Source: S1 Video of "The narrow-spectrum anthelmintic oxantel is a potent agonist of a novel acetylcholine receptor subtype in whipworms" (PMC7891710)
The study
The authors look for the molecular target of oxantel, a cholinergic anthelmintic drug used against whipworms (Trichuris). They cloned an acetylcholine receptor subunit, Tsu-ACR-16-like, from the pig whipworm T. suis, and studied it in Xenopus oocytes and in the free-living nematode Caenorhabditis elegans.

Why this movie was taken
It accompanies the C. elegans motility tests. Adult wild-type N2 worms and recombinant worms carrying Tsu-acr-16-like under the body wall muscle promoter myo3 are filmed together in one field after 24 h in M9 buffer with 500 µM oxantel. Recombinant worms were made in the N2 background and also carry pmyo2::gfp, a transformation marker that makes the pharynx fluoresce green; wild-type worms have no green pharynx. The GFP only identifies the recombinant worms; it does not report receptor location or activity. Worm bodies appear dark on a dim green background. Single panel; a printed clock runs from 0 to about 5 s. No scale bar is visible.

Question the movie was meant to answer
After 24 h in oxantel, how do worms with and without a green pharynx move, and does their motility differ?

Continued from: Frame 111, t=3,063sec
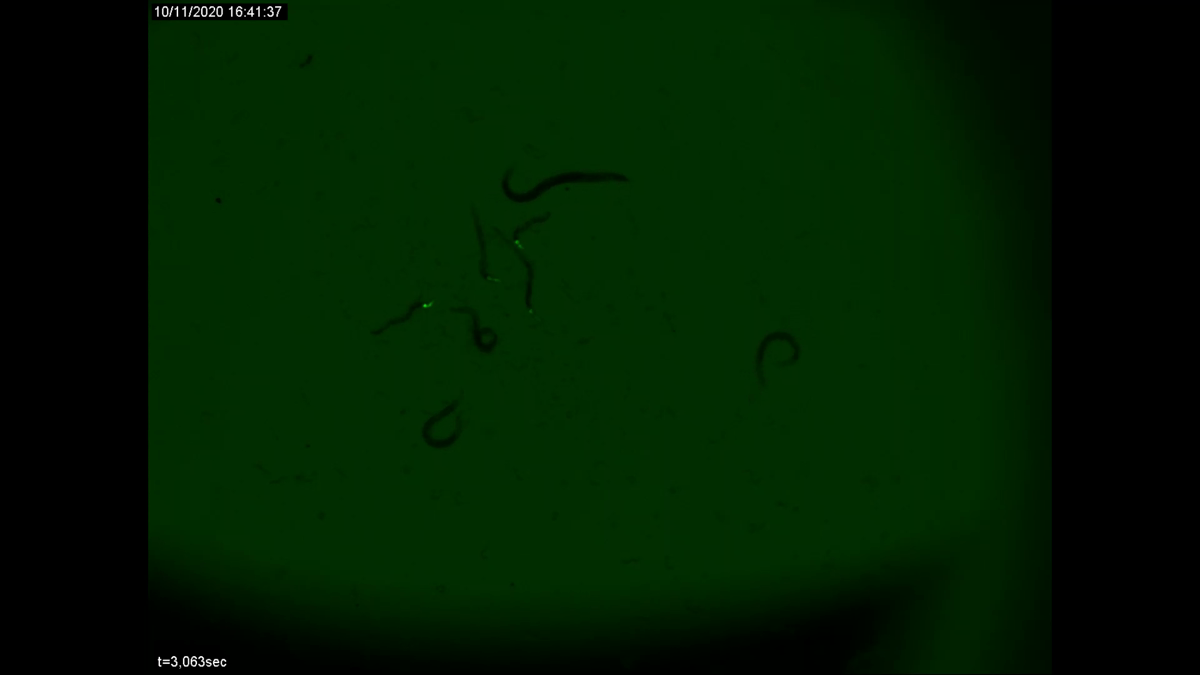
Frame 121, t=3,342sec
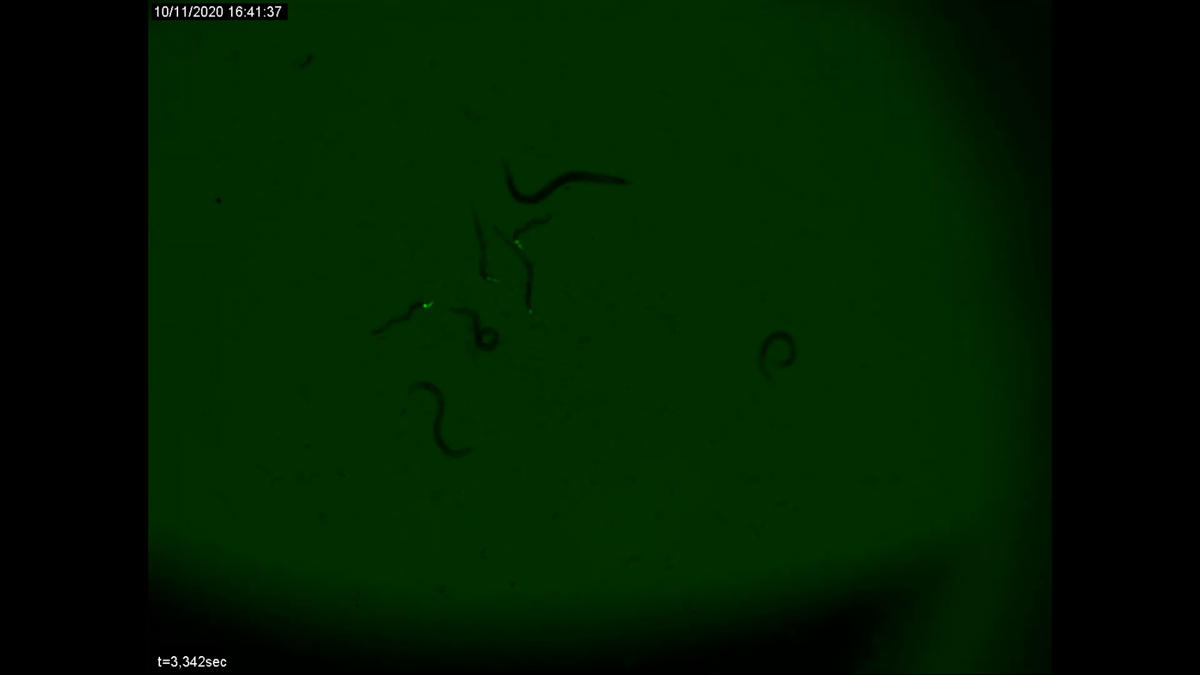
The spiral worm's muscle completes its release and hands contraction to the opposite side, showing that a wild-type worm can hold a coil for over half a second in oxantel and then resume swimming. Its teardrop loop opens into a hook within about 0.06 s. By about 0.17 s one end begins bending the opposite way, and that bend deepens to make a full S. Elastic recoil of the cuticle and pressurised body could help uncoil it, but recoil alone would not carry the end past straight, so the opposing muscle must have shortened.

In the largest worm, the hooked end straightens over the whole interval as the old bend moves toward mid-body, probably the start of another slow reversal. The worm lying apart instead tightens its hook toward a closed loop, still favouring one side. The looped worm stays coiled.

The marked worms make no swimming bend up to 3.34 s. The one that had slowly reshaped now holds its new posture, and the other three change little. That fits muscle poorly responsive to motor drive, though a failing motor circuit would look the same.

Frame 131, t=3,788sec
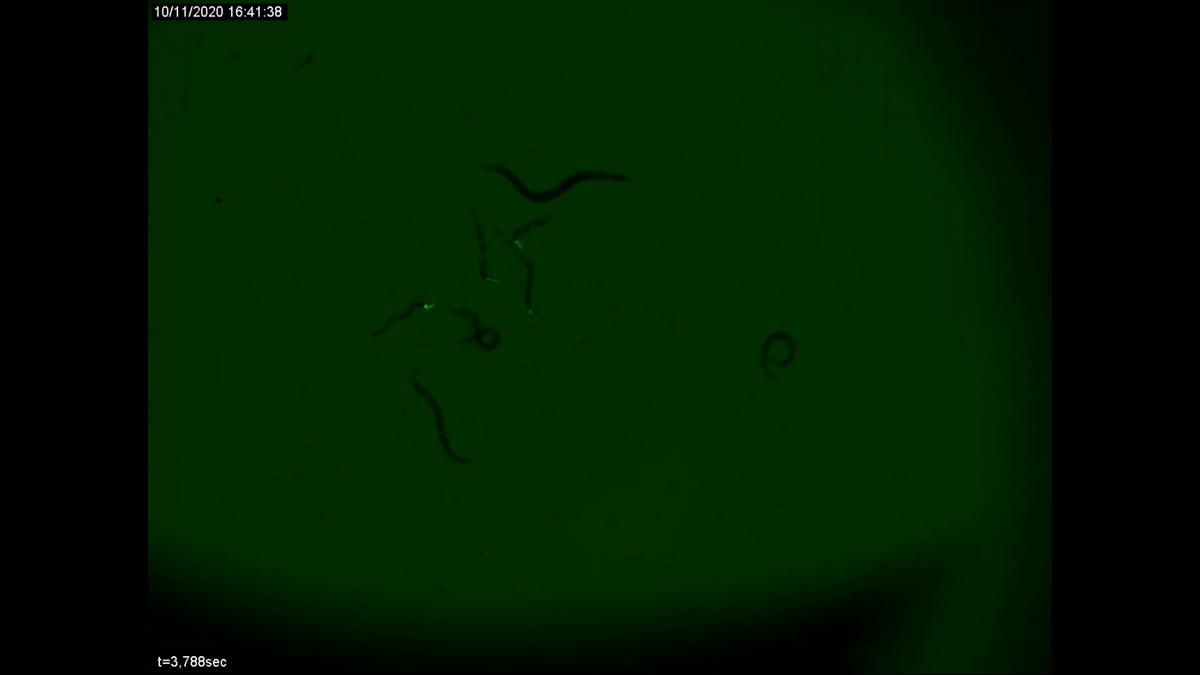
Wild-type muscle keeps alternating between sides, and the largest worm confirms the slow reversal I suspected. Its hooked end straightens over about 0.17 s and by the last image has begun curving the other way, while the older bend shifts slightly toward mid-body. The former spiral worm follows its release with another switch: one arm of its S unbends gradually, then passes straight and starts to bend oppositely as the rest of the body flattens. Resumed alternation after a long coil argues against irreversible contracture of its native muscle.

The other two still favour one side. The worm lying apart holds its loop almost unchanged throughout. The looped worm instead winds further, one end sweeping past and across its own body, so its coil is actively maintained or deepened rather than frozen. The clock leaps 0.22 s before the last image although every worm has moved only an ordinary step, so the hold may have lasted nearer 0.3 s than the printed 0.45 s.

No marked worm makes a swimming bend, now for about seven normal cycles. The one that had slowly reshaped begins turning its head back toward its earlier direction. Oxantel probably acts through Tsu-ACR-16-like, but without drug-free recombinant worms the movie cannot exclude a transgene effect alone.

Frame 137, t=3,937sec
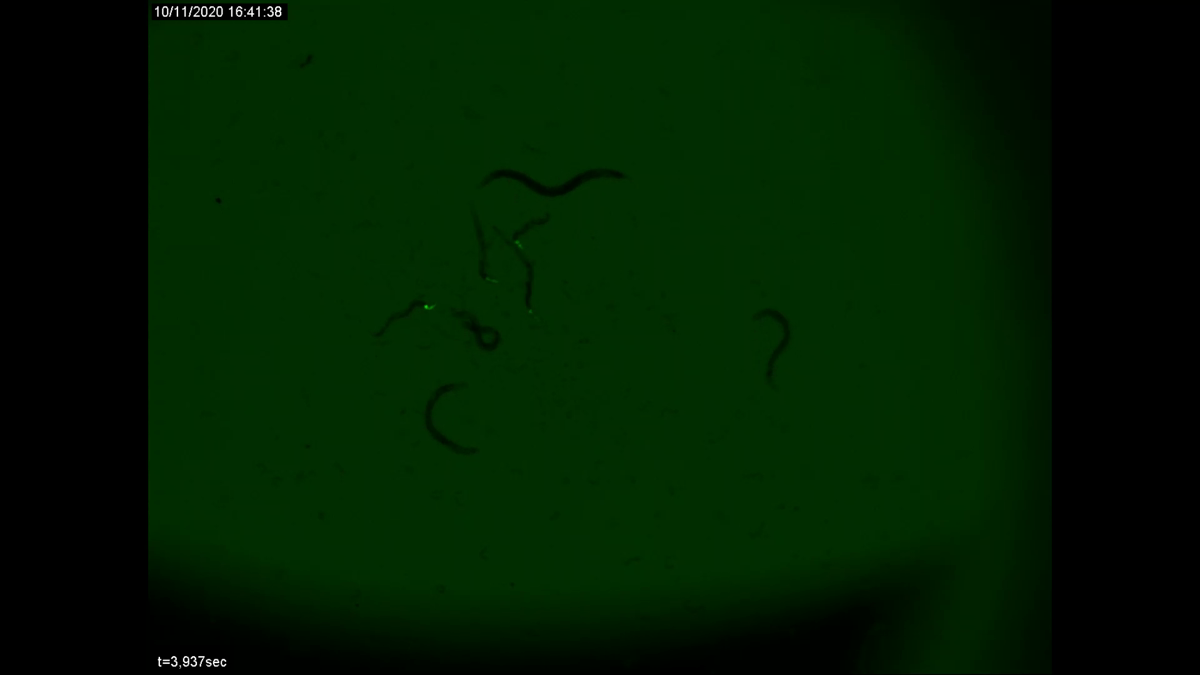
Wild-type muscle again releases long-held bends and lets the opposing side take over. In the worm lying apart, the closed loop opens into a hook, then a question-mark shape, and the unwinding end finishes slightly bent the opposite way. Its one-sided hold was therefore prolonged but reversible. The former spiral worm goes from a shallow S to a broad C, completing the switch it had begun. In the largest worm, the reversing end forms a full new bend as the older one flattens and shifts along the body, so the slow wave is propagating. The looped worm stays coiled, folding its crossing end against its other arm.

All four wild-type worms jump between the first two images, several times their usual step, then change smoothly. The clock had leapt by 0.22 s, about 0.17 s more than one normal step, just before, so those missing moments probably belong here and this interval is unsafe for bend rates.

Three marked worms hardly change across the same gap. The fourth, beside the looped worm, turns its head back by several degrees and partly restores its arch, more slowly than any wild-type neighbour moves. No swimming bend is lost or gained, so failed or strongly weakened muscle drive still fits without revealing its cause.

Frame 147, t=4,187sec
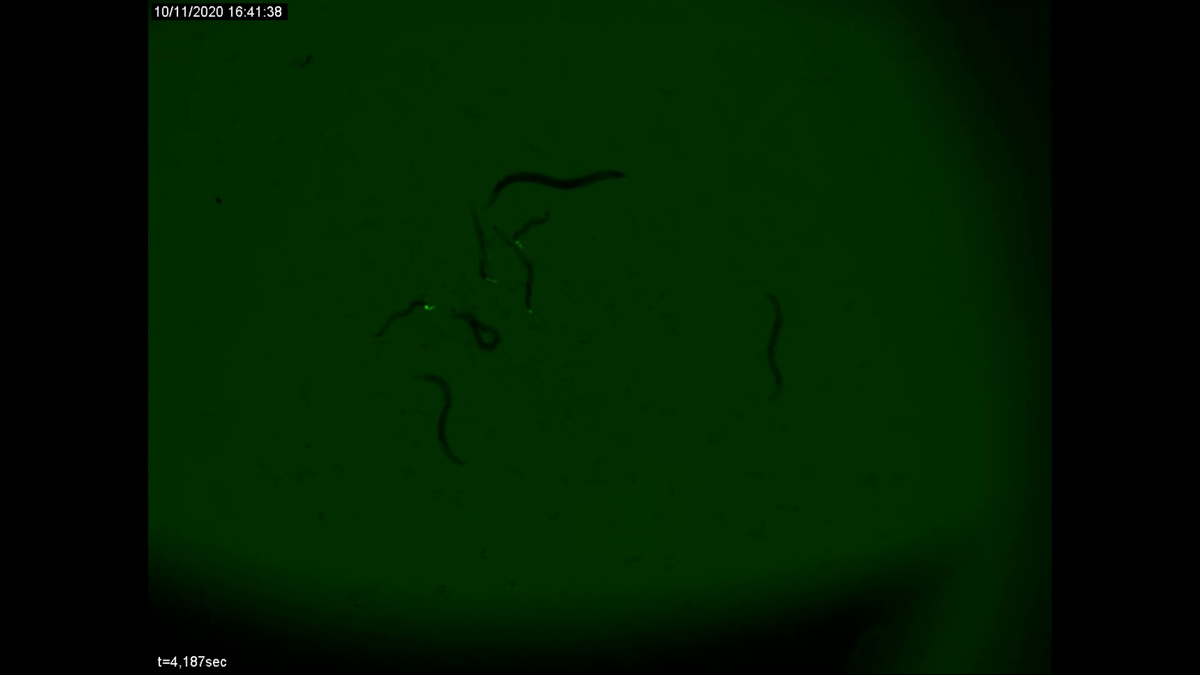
Wild-type motor circuits start a fresh bend at one end and pass it inward, and because motion here is smooth, its timing is usable again. In the former spiral worm, one arm of the C straightens within about 0.1 s, then curls the opposite way by about 0.15 s. That bend deepens and extends inward as the older one is confined to the other half, making an S. This half-switch within 0.25 s is near normal swimming pace.

The worm lying apart loses its question-mark hook and is nearly straight, its two sides momentarily balanced in mid-switch or both relaxing. In the largest worm, the end bend broadens inward and the mid-body bend shifts along and flattens, continuing its slow wave. The looped worm's tight ring loosens slightly into a teardrop, a hint that its shortened side is yielding.

No marked worm makes a swimming bend by 4.19 s, about eight normal cycles, while every wild-type neighbour reshapes. The one beside the looped worm goes on slowly regaining a shallow arch after its earlier flattening; the other three stay almost unchanged. This reinforces the difference in motility, not its mechanism.

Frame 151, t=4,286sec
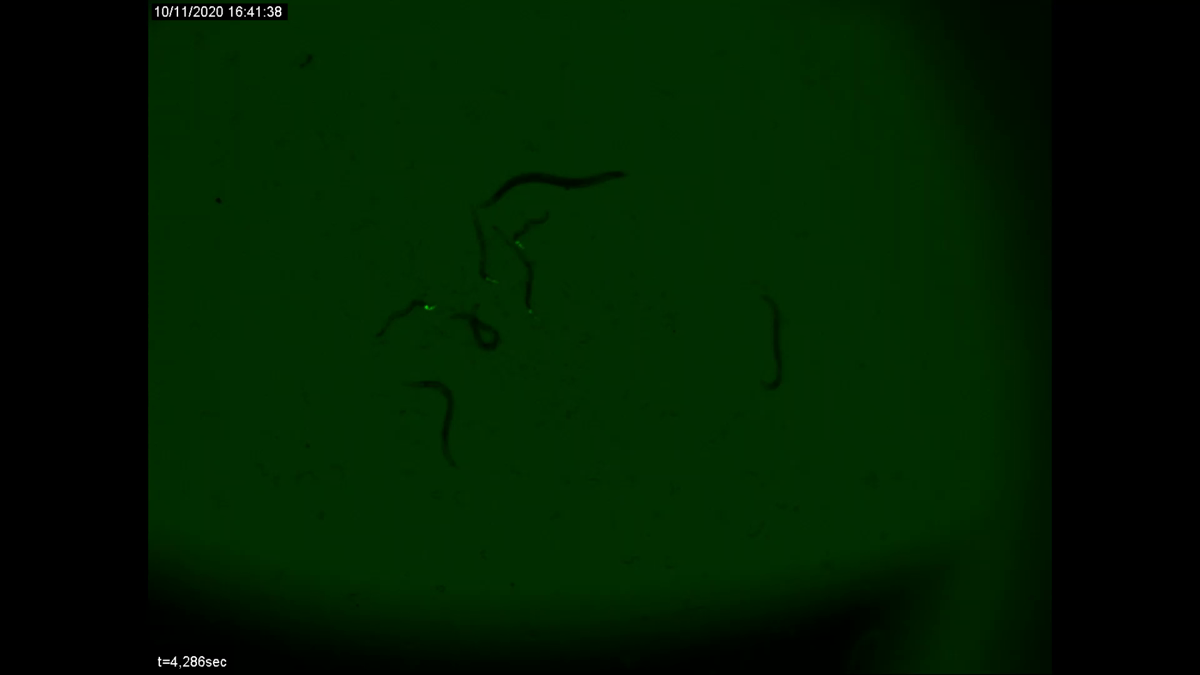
Wild-type muscle goes straight from near-balance into a new one-sided contraction. In the worm lying apart, one end curls into a hook within 0.1 s while the shallow mid-body curves flatten. Its straightness in the last frame was therefore probably mid-switch, not general relaxation.

In the former spiral worm, the new bend sharpens and shifts inward as the end behind it straightens and the older opposite bend flattens toward the far end. The muscle there must be yielding in sequence ahead of the wave, so excitation and inhibition probably remain coordinated along the body. The largest worm's curved end swings outward and begins to straighten, probably the start of its next slow switch. The looped worm's crossing end now sticks out slightly past the other arm, but its ring persists, so there is no real release yet.

None of the marked worms makes a swimming bend, though 0.1 s alone adds little to the evidence already gathered, and it is too short to follow the slow reshaping of the one beside the looped worm.

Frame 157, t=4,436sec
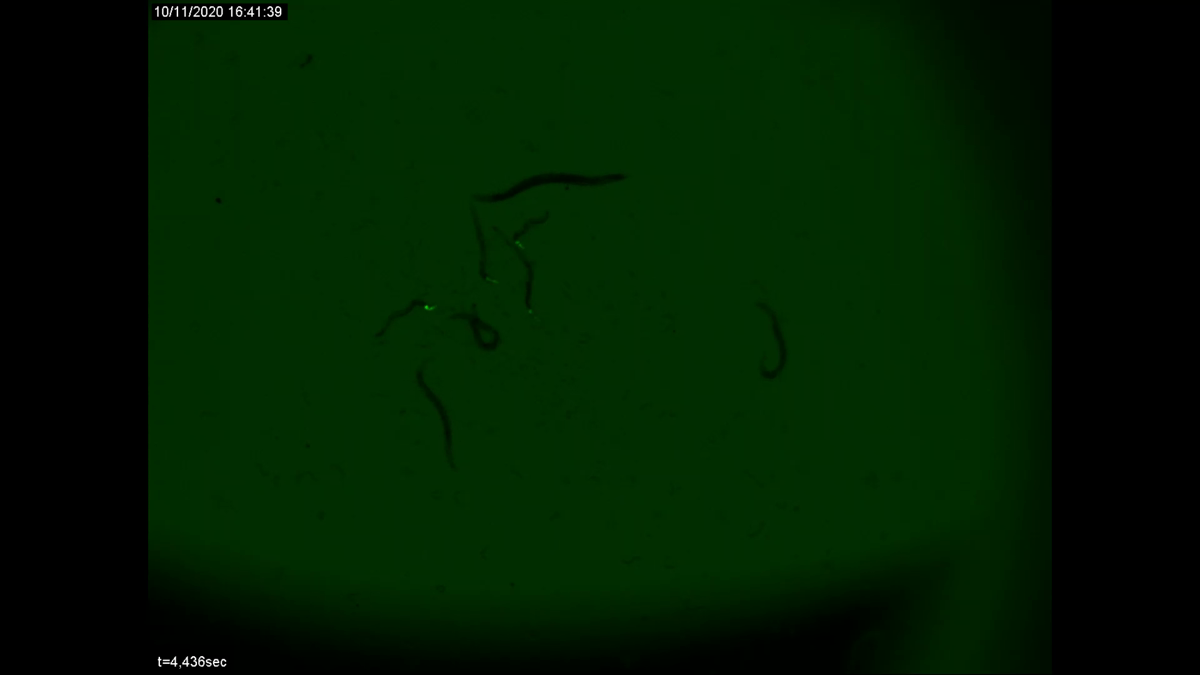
Wild-type motor circuits are starting the next half-cycle while the previous bend is still travelling. In the former spiral worm, the sharp bend near one end opens within about 0.15 s into a shallow mid-body curve, and the tip begins to hook the opposite way. The muscle that shortened there about 0.3 s ago must now be yielding to its opponent, a near-normal swimming pace if it continues.

In the worm lying apart, the small end hook deepens and spreads inward to make a J, so contraction is recruiting neighbouring muscle on the same side. This supports reading its straightness as a mid-switch. The largest worm's curved end keeps swinging outward and now begins to curve the other way as the older bend shifts along the body, confirming the switch suspected last time. The looped worm holds its ring.

The four marked worms still make no swimming bend by 4.44 s; the one beside the looped worm has recovered only about half of its original arch. The motility difference persists without revealing whether their muscle is depolarised, desensitised or simply undriven.

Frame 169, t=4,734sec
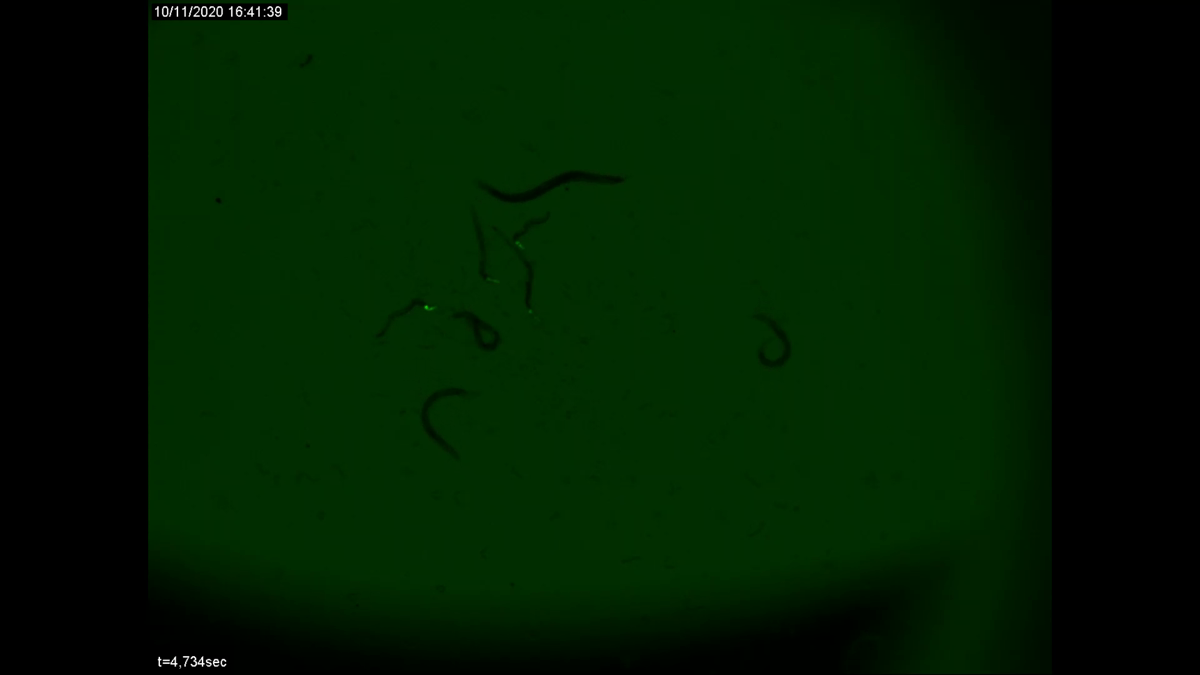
Wild-type motor circuits recruit the new half-cycle along the body until one side's contraction dominates. In the former spiral worm, the small tip hook grows into a cane within 0.1-0.15 s, then a broad C as the older opposite bend disappears and the tip begins to straighten. If the same end has led throughout, it has gone from one C to the next in about 0.8 s, roughly 1.25 cycles per second, slower than typical drug-free swimming but coordinated.

In the largest worm, the reversing end sweeps into a clear new bend while the older one moves toward the far end, so its switch is also propagating. The worm lying apart tightens its J almost into a ring, its same-side contraction still strengthening. The looped worm draws its protruding end back and keeps its ring, weakening my earlier hint that it was yielding.

The four marked worms still make no swimming bend by 4.73 s, about nine normal cycles. The one beside the looped worm changes only slowly, its head turning a few degrees further back toward its earlier direction, so the motility difference persists without revealing its mechanism.

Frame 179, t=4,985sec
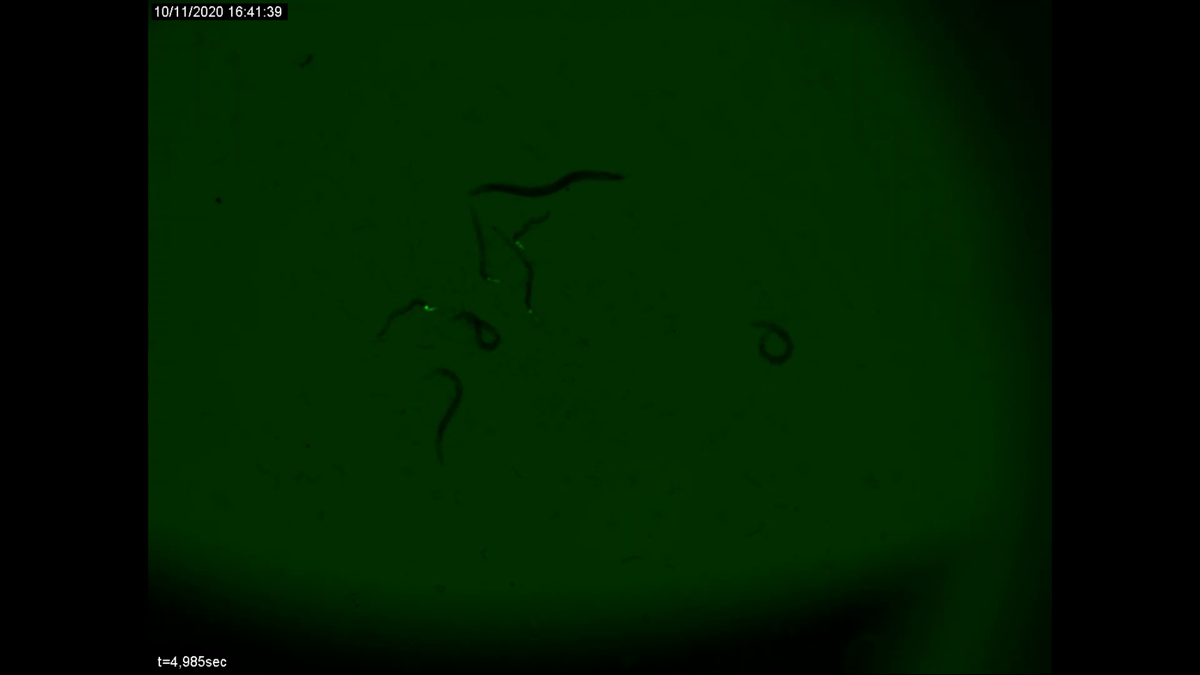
Wild-type motor circuits begin another half-cycle on schedule. In the former spiral worm, the leading end of the C straightens within about 0.05 s, bends the opposite way by 0.15 s and forms a hook by 0.25 s, while the older bend moves toward the far end and flattens. It made a comparable S about 0.8 s ago, which supports the estimate of roughly 1.25 cycles per second if the same end led.

The largest worm's end also straightens and starts curving the opposite way, another slow switch. The worm lying apart closes its J into a ring, its one-sided contraction still strengthening, and the looped worm holds its coil.

The four marked worms make no swimming bend by 4.99 s, about ten normal cycles. Motility in oxantel therefore differs clearly: all unmarked worms actively bend, though unevenly, while marked worms do not swim. One marked worm has flattened, slightly inverted and partly regained its arch over about 3.5 s, so residual weak activity is possible. The contrast fits oxantel acting through Tsu-ACR-16-like in muscle, but drug-free recombinant worms would be needed to exclude a transgene effect, longer recording or prodding to exclude rest, and electrophysiology to separate depolarisation from desensitisation.

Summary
Swimming in *C. elegans* requires body wall muscle to contract on one side while the other relaxes, with the bend passed along the body. After 24 h in oxantel, wild-type worms still do this, unevenly. The S-shaped, curled and straighter adults at 0 s had all reshaped by 0.22 s, and bends travelled along the body by 1.39 s. The worm lying apart switched sides in about 0.28 s at best but held a loop near 3.5 s. Another held a spiral until about 3.06 s, then resumed alternation at roughly 1.25 cycles per second. The largest reversed slowly, and the looped worm mostly stayed coiled. The clock leaps 0.22 s at 3.57-3.79 s and the worms jump one image later, so about 0.17 s is probably missing there.

The four worms with a GFP-marked pharynx made no swimming bend through 4.99 s. One of them did change slowly: its arch flattened and slightly inverted between about 1.4 and 2.9 s, then recovered more than half its height by 4.9 s. Their muscle, or its motor drive, is probably failing. Oxantel probably acts through Tsu-ACR-16-like, but the movie does not show the receptor or separate depolarisation from desensitisation.

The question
The movie answers the motility question clearly for this field. All four clearly visible worms without a marked pharynx bend actively, though at different rates, whereas the four with one do not swim. Comparing 0, 1.39, 3.06, 4.19 and 4.99 s shows wild-type postures changing repeatedly, while two marked worms stay nearly fixed and two reshape slowly. "No swimming" is therefore safer than "completely motionless".

It only partly supports the cause. Four worms per group over 5 s is a small sample, and there are no drug-free recombinant worms or 0 h records, so a transgene effect or poor health remains possible. Wild-type worms in liquid also rest for minutes (PMC2834598), in a sharply bent posture (PMC7478975), so 5 s cannot strictly exclude rest, although all four marked worms resting at once beside four active wild-type worms would be a coincidence.

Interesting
1. Marked worms are slimmer than most wild-type worms, and three of the four are only about half to three-quarters as long as the shortest fully outlined wild-type worm. Some are sharply bent near the head. They may be younger, less healthy, affected by the transgene, or shortened by sustained contraction on both sides. I am confident of the size difference, not its cause; being thinner as well as shorter argues for small animals more than for contraction alone. Measure length and width of age-matched worms before and during oxantel, with drug-free and marker-only controls.

2. Wild-type worms vary in coiling and switching. Oxantel may partly affect native receptors, or starvation and individual state may explain it. The variation is clear; a drug effect is uncertain. Compare coiling time across doses, and in *acr-16* and levamisole-receptor mutants.

3. Two marked worms are not frozen. In the one beside the looped worm, the mid-body moves by up to about two body widths while its ends stay nearly in place, and its head turns about 30 degrees and back over roughly 3.5 s, several times slower than a wild-type cycle. The looped worm's free end comes close to its head during the change, so moving fluid could contribute, yet another marked worm lying about as near to moving animals hardly changes. Another's rear straightens from the start, before the largest worm reaches it at about 1.39 s, so contact did not begin that change. Weak residual muscle activity is plausible, with low to moderate confidence. Film isolated worms, image muscle calcium, and test recovery after washout.

